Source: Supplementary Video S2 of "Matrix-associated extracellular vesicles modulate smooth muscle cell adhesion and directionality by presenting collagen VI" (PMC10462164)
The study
The authors culture human vascular smooth muscle cells and ask how the surrounding matrix, especially fibronectin, and the actin cytoskeleton relate to the release of small extracellular vesicles, and what these vesicles do to cell adhesion and movement.

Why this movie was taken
It belongs to the part on the Arp2/3 complex, a regulator of branched actin. Cells most likely express ARPC2-GFP (green, an Arp2/3 subunit) and F-tractin-RFP (red, F-actin); overlap looks yellow. No drug treatment is mentioned. By the general methods, electroporated cells were plated on fibronectin-coated glass-bottom dishes for 48 h and filmed by spinning-disk confocal at 37°C. Single merged panel, 81 frames; no clock or scale bar visible, and the frame interval of this file is not known.

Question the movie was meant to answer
Where are Arp2/3 and F-actin in a living smooth muscle cell, and how does their distribution change over time?

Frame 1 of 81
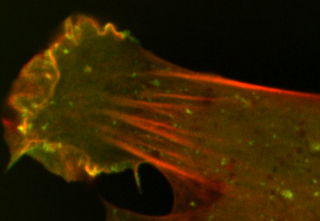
A vascular smooth muscle cell spreading on fibronectin runs two actin systems. At its margin, Arp2/3 binds the sides of existing filaments and nucleates branches, building a mesh whose growth pushes the membrane out as lamellipodia and ruffles. Further back, unbranched filaments are bundled into stress fibres that, in other adherent cells, contract through myosin II and pull on the matrix through focal adhesions. The movie asks where ARPC2-GFP, an Arp2/3 subunit, meets F-actin reported by F-tractin-RFP, and how long those meetings last.

This cell is already polarised. Its fan-shaped end carries a scalloped rim and curved folds where ARPC2 and F-actin coincide, which fits branched actin in ruffles, some probably folded back over the dorsal surface. Behind the rim lies a broad lamella poor in F-actin bundles, and from there stress fibres converge into the cell body, rich in F-tractin but with ARPC2 no stronger than in the lamella. A thick bundle lines the smooth, concave flank, as expected of an edge under tension that is not protruding.

ARPC2 also gathers in small spots through the cytoplasm, most with a weak F-tractin peak, though GFP light leaking between channels could add to it. They may be endosomes, where Arp2/3 is known to build branched actin (PMC3380866), but aggregates of the expressed protein are possible. Whether the rim is advancing or withdrawing cannot be told from one frame.

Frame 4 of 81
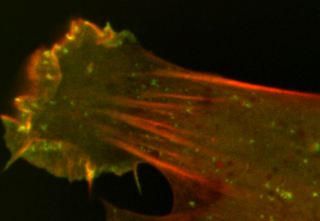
The front's branched-actin sheets are remodelling quickly while the contractile system behind holds still. The outermost sheet of the fan draws back toward the cell body, and its rim turns diffuse as its inner fold stays nearly fixed. That fits an unattached lamellipodium lifting off the fibronectin and folding back as a ruffle, so part of the apparent withdrawal may be movement out of the focal plane. Nearby, the scalloped rim buckles into a tighter fold, still carrying ARPC2 and F-actin together.

Withdrawal is local. Just beyond the withdrawing sheet, blurred F-actin gives way within a frame or two to a flat lobe with a straight, F-tractin-rich side, probably a raised sheet settling down. On the shoulder beside the tight fold, a small lobe rich in ARPC2 but poor in F-actin enlarges, perhaps new protrusion with sparse filaments. On the opposite flank, a thin spike rich in F-tractin appears from a spot where both markers were concentrated. Its tip carries little ARPC2, suggesting bundled, filopodium-like actin, though a fold coming into focus could look similar.

The stress fibres barely change, as expected if adhesions anchor them, so their turnover is slower than the rim's.

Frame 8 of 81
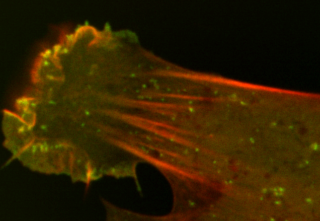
The front keeps folding its branched-actin sheets, and ARPC2 and F-actin now separate across the edge. At the fan's apex, the crumpled F-actin fold smooths into an arch that moves steadily inward, leaving small ARPC2-rich points outside it. Probably the older network is swept rearward while Arp2/3 nucleates fresh, still sparse actin at the membrane, though a ruffle tilting out of focus could also separate the signals. The neighbouring lobe persists, ARPC2-rich and F-actin-poor, but grows little.

Along the rest of the front, long folds shorten and pack into compact clumps where both markers coincide. Blurred F-actin spreads beyond them, probably ruffles lifting above the focal plane rather than attached protrusion.

Inside the fan, a patch carrying both markers curls and fades, as a transient actin-coated membrane might, while a nearby ARPC2 spot brightens without matching F-actin. Clustered spots in the cell body also rearrange, so they are mobile, probably vesicle-associated. The stress fibres still hold.

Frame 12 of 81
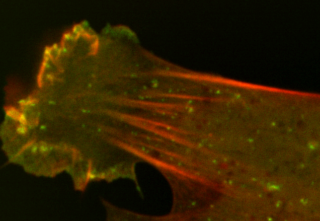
The front is now dividing its behaviour: one side pulls its ruffles in while the other extends attached sheet. Along the upper margin, the blurred F-actin outside the edge fades as the rim shifts inward and sharpens into a thin line, as if a raised ruffle were settling or folding back. The apex arch crumples into an angular fold. Lower on the front, a narrow fold broadens within a frame or two into a band rich in both markers, probably a sheet tilting into the focal plane, and fresh out-of-focus F-actin beside it suggests another lifted ruffle.

On the opposite flank, the membrane advances modestly. One F-tractin spike loses much of its free length as the lamella fills in around its base, and another gives way to a wider pointed lobe. The shoulder lobe now gains an F-actin rim, which supports nascent protrusion, with filaments accumulating where ARPC2 was already enriched.

A cytoplasmic ARPC2 spot becomes two, by splitting or by two vesicles separating. The stress fibres hold.

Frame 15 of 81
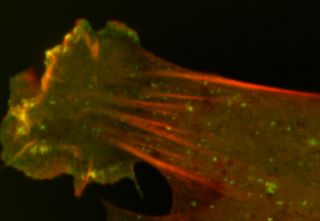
The front converts a raised, out-of-focus ruffle into a flat sheet. The diffuse F-actin seen beside the compact clump sharpens within one frame, and a thin lobe then fills in with a fine ARPC2-rich outer margin. F-actin stays concentrated and blurred on the lobe's inner side, so part of the membrane is probably still lifted there. The speed fits an existing sheet settling into the focal plane, with Arp2/3 then sustaining its edge; growth by new assembly alone is less likely. Whether it has attached to fibronectin is not shown.

Next to it, the rim's small inner folds fade while its F-actin gathers into one thick ridge that shifts inward and joins the clump. ARPC2-rich membrane remains just outside, again suggesting that older filaments move rearward behind a nucleating edge.

The opposite margin and shoulder lobe advance slightly. In the cell body, one elongated ARPC2 spot loosens into a cluster, while the stress fibres hold.

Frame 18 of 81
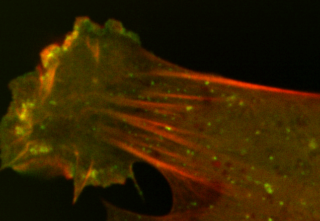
The front starts a new ruffle from a patch already rich in Arp2/3. On the upper rim, a small scallop swells into a rounded lobe outlined by ARPC2, then its outer part becomes strongly F-actin-rich within a frame, with blurred F-actin just beyond. That order fits branched nucleation followed by filament build-up, although a curling fold entering focus could brighten as suddenly.

Below it, the thick F-actin ridge broadens, splits into strands and separates from the compact clump, so their joining was temporary. The raised ruffle alongside shrinks while its flat sheet stays.

The lower margin reverses: its sheet draws inward, F-actin concentrates into a band, and blurred ARPC2 remains outside, probably as the edge lifts. A neighbouring F-tractin-rich spike lengthens slightly and stands out as this sheet withdraws, so it may be held at its tip. Between apex and shoulder lobe, ARPC2-rich membrane partly fills the notch. The stress fibres still hold.

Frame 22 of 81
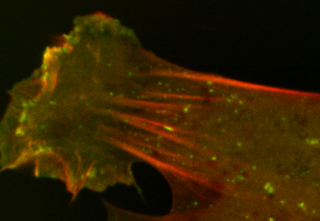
The lower front completes a withdraw-and-replace cycle. Its old sheet pulls inward and packs into an arched band, meeting an ARPC2-rich cluster already inside. A new sheet then fills the bay within about a frame, first as blurred F-actin alone, then flat, with an ARPC2-rich rim and a straight F-tractin-rich side, probably a taut edge or fold. Such speed fits a raised ruffle swinging down onto the substrate better than assembly alone.

F-actin appearing before Arp2/3 would be odd for branched nucleation. Here F-actin leads on advancing edges, whereas ARPC2 trailed outside the withdrawing sheet, so the markers were probably captured one after the other, F-tractin up to about half a frame later. Earlier readings of ARPC2 outside F-actin as fresh nucleation are therefore less secure at fast edges, but the slow shoulder lobe kept its ARPC2 excess too long for this.

At the other end, membrane fills the notch between apex and shoulder lobe, and the merged lobe advances. The rounded ruffle nearby collapses into a compact fold, while the compact clumps lose F-actin faster than ARPC2. The stress fibres hold.

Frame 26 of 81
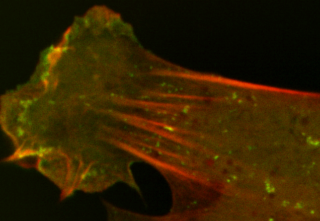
The cell pushes its front outward in two sectors while letting go of the sheet beside one of them. The apex advances steadily with an F-actin-rich edge, and the middle of the front bulges forward, leaving its ARPC2 clumps almost in place. These loosen and keep losing F-actin, so branched networks there are probably disassembling.

Next to the bulge, the sheet withdraws within about two frames. F-actin tightens into a smooth concave rim, which suggests tension between the bulge and a thick spike that still projects and may be anchored at its tip. ARPC2 briefly trails outside this rim, while F-actin leads at advancing edges, which again supports sequential capture of the markers.

Below the spike, the recent sheet persists and fills its jagged edge into a nearly straight margin between F-actin-rich corners. Blurred F-actin then appears in the remaining gap, probably another ruffle coming down. The stress fibres hold.

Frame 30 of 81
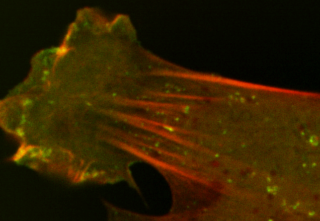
The lower front turns from extension to withdrawal soon after closing its gap. The gap's blurred F-actin flattens into sheet continuous with its neighbour, which supports a ruffle settling there. The sheet's pointed corner then pulls inward, its F-actin folds shorten and its edge blurs, probably as the membrane lifts off again. ARPC2 outside this withdrawing edge again fits sequential capture. The spike also shortens into a thick wedge rich in both markers, so any anchorage at its tip was weak or has given way. As the concave rim beside it draws in and meets an ARPC2 clump, F-actin joins that clump.

Elsewhere, the apex splits: its middle folds back into an F-actin-rich notch, with a blurred ruffle beyond, while lobes remain on both sides. On the upper front, a rounded lobe advances as the F-actin clump behind it shrinks to a knot, consistent with disassembly or unfolding of older ruffles. The stress fibres hold, so these reversals remain peripheral.

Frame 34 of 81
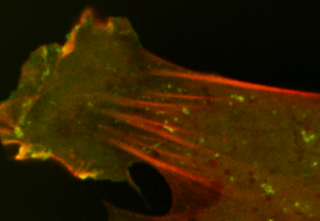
The lower front finishes pulling in one sheet while its neighbour extends another, so protrusion shifts along the edge within a few frames. The withdrawing sheet gathers its F-actin into a smooth concave rim between the wedge and an ARPC2-rich corner, which suggests membrane tension between two more resistant points. The ARPC2 cluster inside is overtaken by this rim and flattens into a band where both markers coincide, so older branched network is probably being compacted as well as disassembled.

On the wedge's other side, blurred F-actin appears in the bay, then becomes a flat lobe with an F-actin-rich border one frame later, again fitting a ruffle settling down. ARPC2 clumps behind it stay nearly in place.

The upper rounded lobe advances more gradually, leaving its ARPC2 spots behind, as attached growth would. At the apex, one lobe narrows to an F-actin-rich point while the other broadens. Deep ARPC2 clusters rearrange, but the stress fibres hold.

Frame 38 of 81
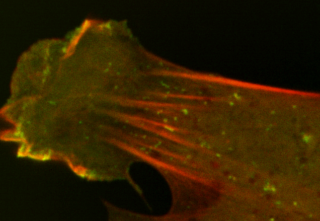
The front keeps one attached-looking lobe growing while the sectors on both sides pull in, so Arp2/3-driven protrusion persists in one place and fails beside it. The upper rounded lobe advances a little each frame, its jagged rim rounding into a smooth arc. The ARPC2 clusters behind stay nearly fixed but loosen and fade, as expected if old ruffle networks are dismantled while assembly at the edge continues.

The pointed apex sinks back, and F-actin at its base tightens from a wedge into a long straight ridge, probably a fold under tension. ARPC2 trails outside it, while F-actin leads the advancing lobe, again fitting sequential capture.

The flat lobe beyond the rounded one also reverses, drawing into a taut, F-actin-rich point, so settling did not secure it. Along the lower rim, short inward F-actin folds merge into a compact knot, and the ARPC2 clump near the wedge narrows into an angular edge where both markers coincide. Deep ARPC2 clusters rearrange; the stress fibres hold.

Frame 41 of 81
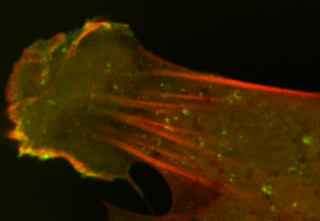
The growing lobe keeps advancing but begins to fold its own sheet, so protrusion there is turning into ruffling. Its outer margin moves forward each frame and its F-actin band widens, while its upper rim becomes jagged and new F-actin-rich folds appear on and behind it by the last two frames. Probably assembly outpaces adhesion there and the loose membrane buckles back, though a fold entering focus would look similar.

The neighbouring point and wedge both shorten and blunt. Along the lower rim, the compact knot spreads into an almost continuous F-actin band as the edge smooths, suggesting that the gathered folds are being stretched or merged along a taut margin. ARPC2 lies just outside this band. The offset widens while the edge withdraws at nearly constant speed, whereas sequential capture alone would keep it constant, so a thin ARPC2-rich fringe with few filaments is probably being left outside.

At the apex, the straight ridge bends and thins, and blurred F-actin appears beyond it, probably a newly lifted ruffle. Deep ARPC2 spots rearrange; the stress fibres hold.

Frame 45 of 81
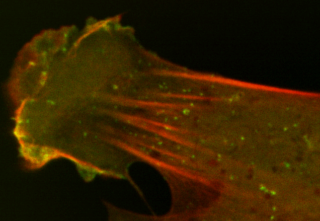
The lower front restarts protrusion from its retracted rim in two different ways. Beside the compact clump, faint blurred F-actin appears, becomes a bright crescent one frame later, then flattens into a lobe where both markers coincide, again fitting a ruffle settling down. Further along, a small lobe grows steadily outside the taut F-actin band, ARPC2-rich but F-tractin-poor throughout. Sequential capture predicts leading F-actin on an advancing edge, so this offset is probably real: Arp2/3 enriched in a sheet with sparse filaments, or with filaments that F-tractin labels weakly. Similar ARPC2-rich scallops emerge outside the apex ridge, whose end extends into an F-actin-rich point.

In the bay under the fan, a thin process whose free tip has advanced since the start now appears to reach the facing cell margin, as a filopodium-like bridge would.

The neighbouring point and wedge withdraw into one straighter, F-actin-rich edge, probably under tension. The large rounded lobe keeps filling upward, its new folds mostly smoothing out, but its outer margin stalls and blurs, perhaps as it lifts. Deep ARPC2 clusters stretch and separate; the stress fibres hold.

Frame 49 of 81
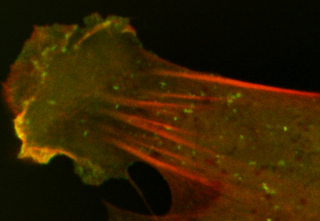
The lower front turns its taut edge back into spreading sheet. The small ARPC2-rich lobe widens each frame while the F-tractin band behind it shortens from that end, so the bundle there probably disassembles or unfolds as membrane spreads. The lobe stays F-tractin-poor over this longer run, which strengthens the reading of a real offset: Arp2/3 enriched where filaments are sparse or poorly labelled.

The recently settled lobe beside it does the opposite, shrinking into a compact, F-actin-rich clump with a pointed corner, as a poorly attached sheet might fold up.

The large rounded lobe gains ground mainly toward the apex. Its outer margin first slips back and only regains its earlier reach by the last frame, so outward growth there has nearly stopped. Its blurred F-actin sharpens and its arc becomes angular, with points ahead of a slightly withdrawn, ARPC2-edged stretch, suggesting uneven anchorage. The ARPC2 clusters behind keep breaking up.

At the apex, the F-actin point extends, then disappears as ARPC2-rich scallops enlarge and the ridge shortens. A curved F-actin fold forms on the adjoining shoulder. The stress fibres hold.

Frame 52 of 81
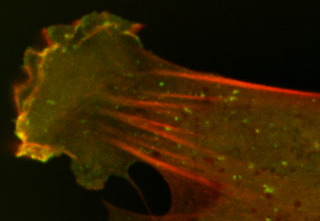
The large rounded lobe gives up its long advance and collapses into folds, so its earlier steady growth, which I read as attached, did not produce durable anchorage. Its margin pulls in within about two frames, with ARPC2 trailing outside, again as sequential capture predicts. F-actin, previously spread through the sheet, gathers into a jagged outer rim and an inner band running along the fading ARPC2 clusters, with a dim strip between. The inner band is probably a crease where the sheet lifts and bends, so old ruffle sites may be mechanical hinges or may nucleate filaments again.

Meanwhile the apex spreads, its ARPC2-rich scallops merging into a broader sheet as the F-actin ridge behind thins. An F-actin-rich point grows from the adjoining shoulder. The small lower lobe lengthens while membrane beside it withdraws into a notch; F-actin at its tip finally rises, suggesting filaments accumulating where ARPC2 was enriched. The stress fibres hold.

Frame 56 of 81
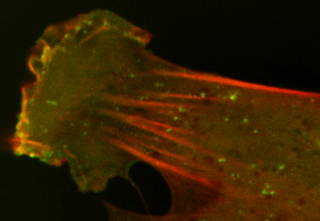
The front keeps dismantling the collapsed lobe while protrusion resumes on both sides of it. The lobe's outer rim draws inward each frame and its upper part rounds into a narrow loop, staying F-actin-rich. Most of the inner band loses F-actin and breaks into faint ARPC2 spots, but its end beside the loop gathers both markers into a bright knot. The faded stretch was therefore probably a transient crease, whereas the knot could be compacted membrane or renewed nucleation.

At the compact clump, the inner F-actin ridge sharpens and extends outward as a blurred, F-tractin-rich projection, probably a lifted fold or bundle. In the notch beside it, new membrane appears ARPC2-rich first, then gains F-actin at its advancing tip. This is the reverse of the sequential-capture offset, so it fits Arp2/3 recruitment before filament build-up.

Behind this front, diffuse F-tractin and ARPC2 in the lamella have both risen by about 15-20% since frame 45 while the cell body stays level. A locally thicker lamella or denser actin mesh would explain this better than Arp2/3 recruitment alone.

The apex widens as its notches fill into a smoother arc, and the shoulder point broadens into an F-actin-rich lobe. The stress fibres hold.

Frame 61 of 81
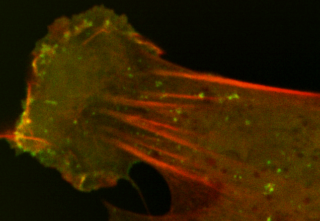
The lower front joins separate protrusions into one continuous sheet, while the collapsed lobe is still being cleared. Membrane closes the notch beside the compact clump within about two frames, led by an F-actin-rich corner. The small lower lobe, long ARPC2-rich and F-tractin-poor, then gains an F-actin border and a fold rich in both markers. This supports filaments accumulating after Arp2/3, though the fold may be membrane buckling where the sheets meet.

At the clump, the F-tractin-rich projection sharpens and appears continuous with the inner ridge. It carries little ARPC2, so a bundle or lifted fold is more likely than a branched sheet.

The collapsed lobe's loop flattens against the ARPC2 clusters, which lose F-actin, consistent with network disassembly outpacing Arp2/3 loss. The taut edge beside it draws in, with ARPC2 trailing outside.

The apex advances as ragged, F-actin-poor sheet, and the shoulder's F-actin-rich point stretches along the flank. One deep ARPC2 cluster spreads while another compacts; the stress fibres hold.

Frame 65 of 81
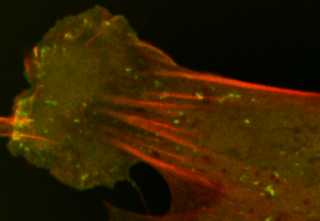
The front reopens along its tense edge, and the straight F-actin ridge there is dismantled as membrane spreads past it. Blurred F-actin appears outside both ends of this edge, then thins into flatter sheet, while the ridge loses F-actin, leaving a notch between the two new lobes. This again fits ruffles settling down, with tension probably relaxing. ARPC2 spots of the collapsed lobe stay behind, nearly fixed and F-actin-poor.

At the clump, a second F-tractin-rich projection forms beside the first, appearing blurred and sharpening within about two frames, with weaker F-actin between them. The pair may therefore be thickened sides of one lifted sheet, making a lone bundle less likely, though their outer ends lie beyond view.

The lower sheet loses its F-actin border and fold, leaving mainly an ARPC2-rich spot, so that buildup was temporary. The shoulder point fills into a smooth F-actin-rich arc joining the flank. The stress fibres hold.

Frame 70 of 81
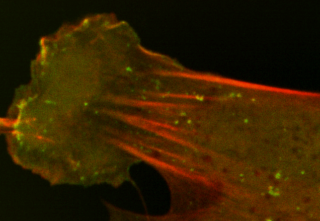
The front shifts protrusion to its lower side and folds elsewhere: Arp2/3-rich ruffles return along the upper margin, and the apex pulls in over the last two or three frames. There, a narrow F-actin fleck lengthens into a fold where both markers coincide, while the scalloped edge beside it thickens and blurs, probably lifting. The long oblique F-actin fold breaks up, leaving a short arch at the rim. The shoulder arc also sinks into a concave, F-actin-rich line with ARPC2 outside, the offset seen before at withdrawing edges.

At the clump, the two F-tractin-rich projections converge on almost one base as the ARPC2-rich band tightens into a thin arc. This supports the sides of one lifted sheet being drawn together. Their inner ridges shorten and fragment, so that actin is being dismantled or leaving focus.

Below it, the ARPC2-rich, F-actin-poor sheet makes the largest advance, moving out steadily each frame by about a tenth of the fan's radius in all, and regains an F-actin border. Attached growth driven by Arp2/3 would look like this, with filaments building up behind the moving edge. A cytoplasmic ARPC2 spot brightens and compacts; the stress fibres hold.

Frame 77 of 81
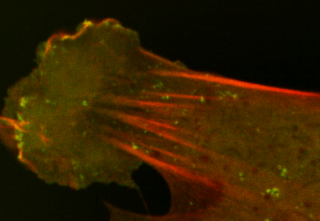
The front gathers its ruffles along the upper margin and spreads fresh sheet beside them. Separate upper folds link into one sinuous F-actin ridge, rich in ARPC2 along part of its length, with blurred F-actin outside, so that edge is probably lifting and buckling. At its corner the ridge draws inward, leaving an ARPC2-rich, F-actin-poor lobe that persists and seems wider than the ridge's step per frame. Sequential capture alone hardly explains that offset; sparse filaments ahead of the ridge are more likely.

Between this corner and the clump, ragged sheet advances gradually while the ARPC2 clump stays nearly fixed, as attached spreading would look.

The paired F-tractin projections resolve into one that bends across the ARPC2 band and forks inside, beside blurred F-actin. This fits a collapsing lifted sheet, though a bundle is possible again. Below, the sheet that had regained its F-actin border withdraws, its rim tightening. The shoulder line straightens; the stress fibres hold.

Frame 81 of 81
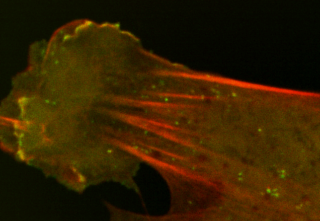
The upper front brings a lifted sheet down outside its old ridge, so protrusion there resumes ahead of existing branched actin. Blurred F-actin beyond the ridge swells, then becomes a smooth lobe with an F-actin-rich margin, while the ridge stays behind it, rich in both markers. My last reading of lifting at this edge therefore covers only part of the sequence, which ends in settling.

The neighbouring ARPC2-rich lobe widens each frame and acquires a faint F-actin rim, again fitting filament build-up where Arp2/3 was enriched. Ragged sheet beside it also advances, while the nearly fixed ARPC2 clump stretches into an F-actin-richer band, perhaps a crease. The lower sheet keeps withdrawing, and a new fold on its rim concentrates both markers, as withdrawn membrane gathering up might. Toward the cell body, sheet spreads along the base of the thin process bridging the bay, and the apex margin tightens into a thin line.

A cytoplasmic ARPC2 spot fades over about four frames, by disassembly or leaving focus. The main stress fibres hold to the end, so the movie's remodelling has been overwhelmingly peripheral.

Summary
The smooth muscle cell combines a restless Arp2/3-rich front with a stable contractile body. Arp2/3 is known to nucleate branched actin that pushes out sheets. Here those sheets repeatedly spread, buckle into ruffles and fold back, with the sector in charge changing along the edge. The lower front replaced a withdrawn sheet by frame 22 and pulled in again from frame 30. A large rounded lobe advanced from about frame 27, stalled at its outer margin near frame 43, then collapsed at frames 50–52 as neighbouring sectors spread. The lower front advanced again until about frame 72 before withdrawing. By frame 81 the upper front was settling a new sheet outside an older ridge. Many fast changes are probably ruffles moving through the focal plane, not assembly alone. The main stress fibres and the flank bundle kept their places throughout. The visible fan's area varied by only about 10% and ended about 5% larger, so protrusion was largely cancelled by withdrawal. Behind the front, diffuse F-tractin and ARPC2 in the mid-lamella rose together by about a fifth between frames 45 and 61, with the cell body level, probably from thicker lamella or denser mesh. Real times are unknown.

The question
The movie answers partly. ARPC2 and F-actin coincide at scalloped rims, folds and compact clumps of the front (frames 1, 18, 38, 81), and these meetings often form and dissolve within a few frames. Stress fibres are rich in F-tractin, but ARPC2 along them is no stronger than in the lamella. ARPC2 also marks cytoplasmic spots, most with a weak F-tractin peak, so they probably carry some F-actin. The spots that could be followed longest mostly rearranged near where they began. The distribution therefore changes quickly at the edge, locally among the spots, and little in the bundles.

The limits are one cell, one optical plane and no frame interval. F-tractin was probably captured up to half a frame after ARPC2, so small offsets at moving edges are unsafe. Leak between channels could add to the spots' F-tractin, and F-tractin can itself bundle actin at high expression (PMC11809415). Localisation alone does not show nucleation.

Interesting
1. A thin process crosses the bay beneath the fan. Its tip is free in frames 1 to about 40, advances steadily, and appears to reach the facing margin by frames 42–44. It then stays continuous to frame 81. Sheet spreads along its base in frames 16–28, draws back, and returns in frames 76–81. Tip advance from a free end favours a filopodium-like bridge over a retraction fibre. Lengthening is fairly sure; true contact and guidance of the sheet are not. Test with z-stacks, fascin and membrane labels, and laser cutting.

2. One lower lobe grew with little F-tractin for its ARPC2 (frames 43–51), reached the lamella's proportion by frame 56, overshot it by frame 60, then fell back by frame 70. Arp2/3 may arrive before dense filaments. Moderate confidence, since F-tractin may under-report. Test with simultaneous two-camera imaging, LifeAct or phalloidin, and the Arp2/3 inhibitor CK-666.

3. ARPC2 clumps lose F-actin faster than ARPC2 at nearly fixed sites. One clump lost about 56% of its F-tractin but 40% of its ARPC2 in frames 22–30, and the collapsed lobe's clusters show the same order in frames 56–65. They may be slowly disassembling branches, or membrane or adhesion sites reused as hinges. The difference in rate is fairly sure; the identity is a guess. Test with ARPC2-GFP photobleaching and with cortactin, coronin, paxillin and endosome markers.

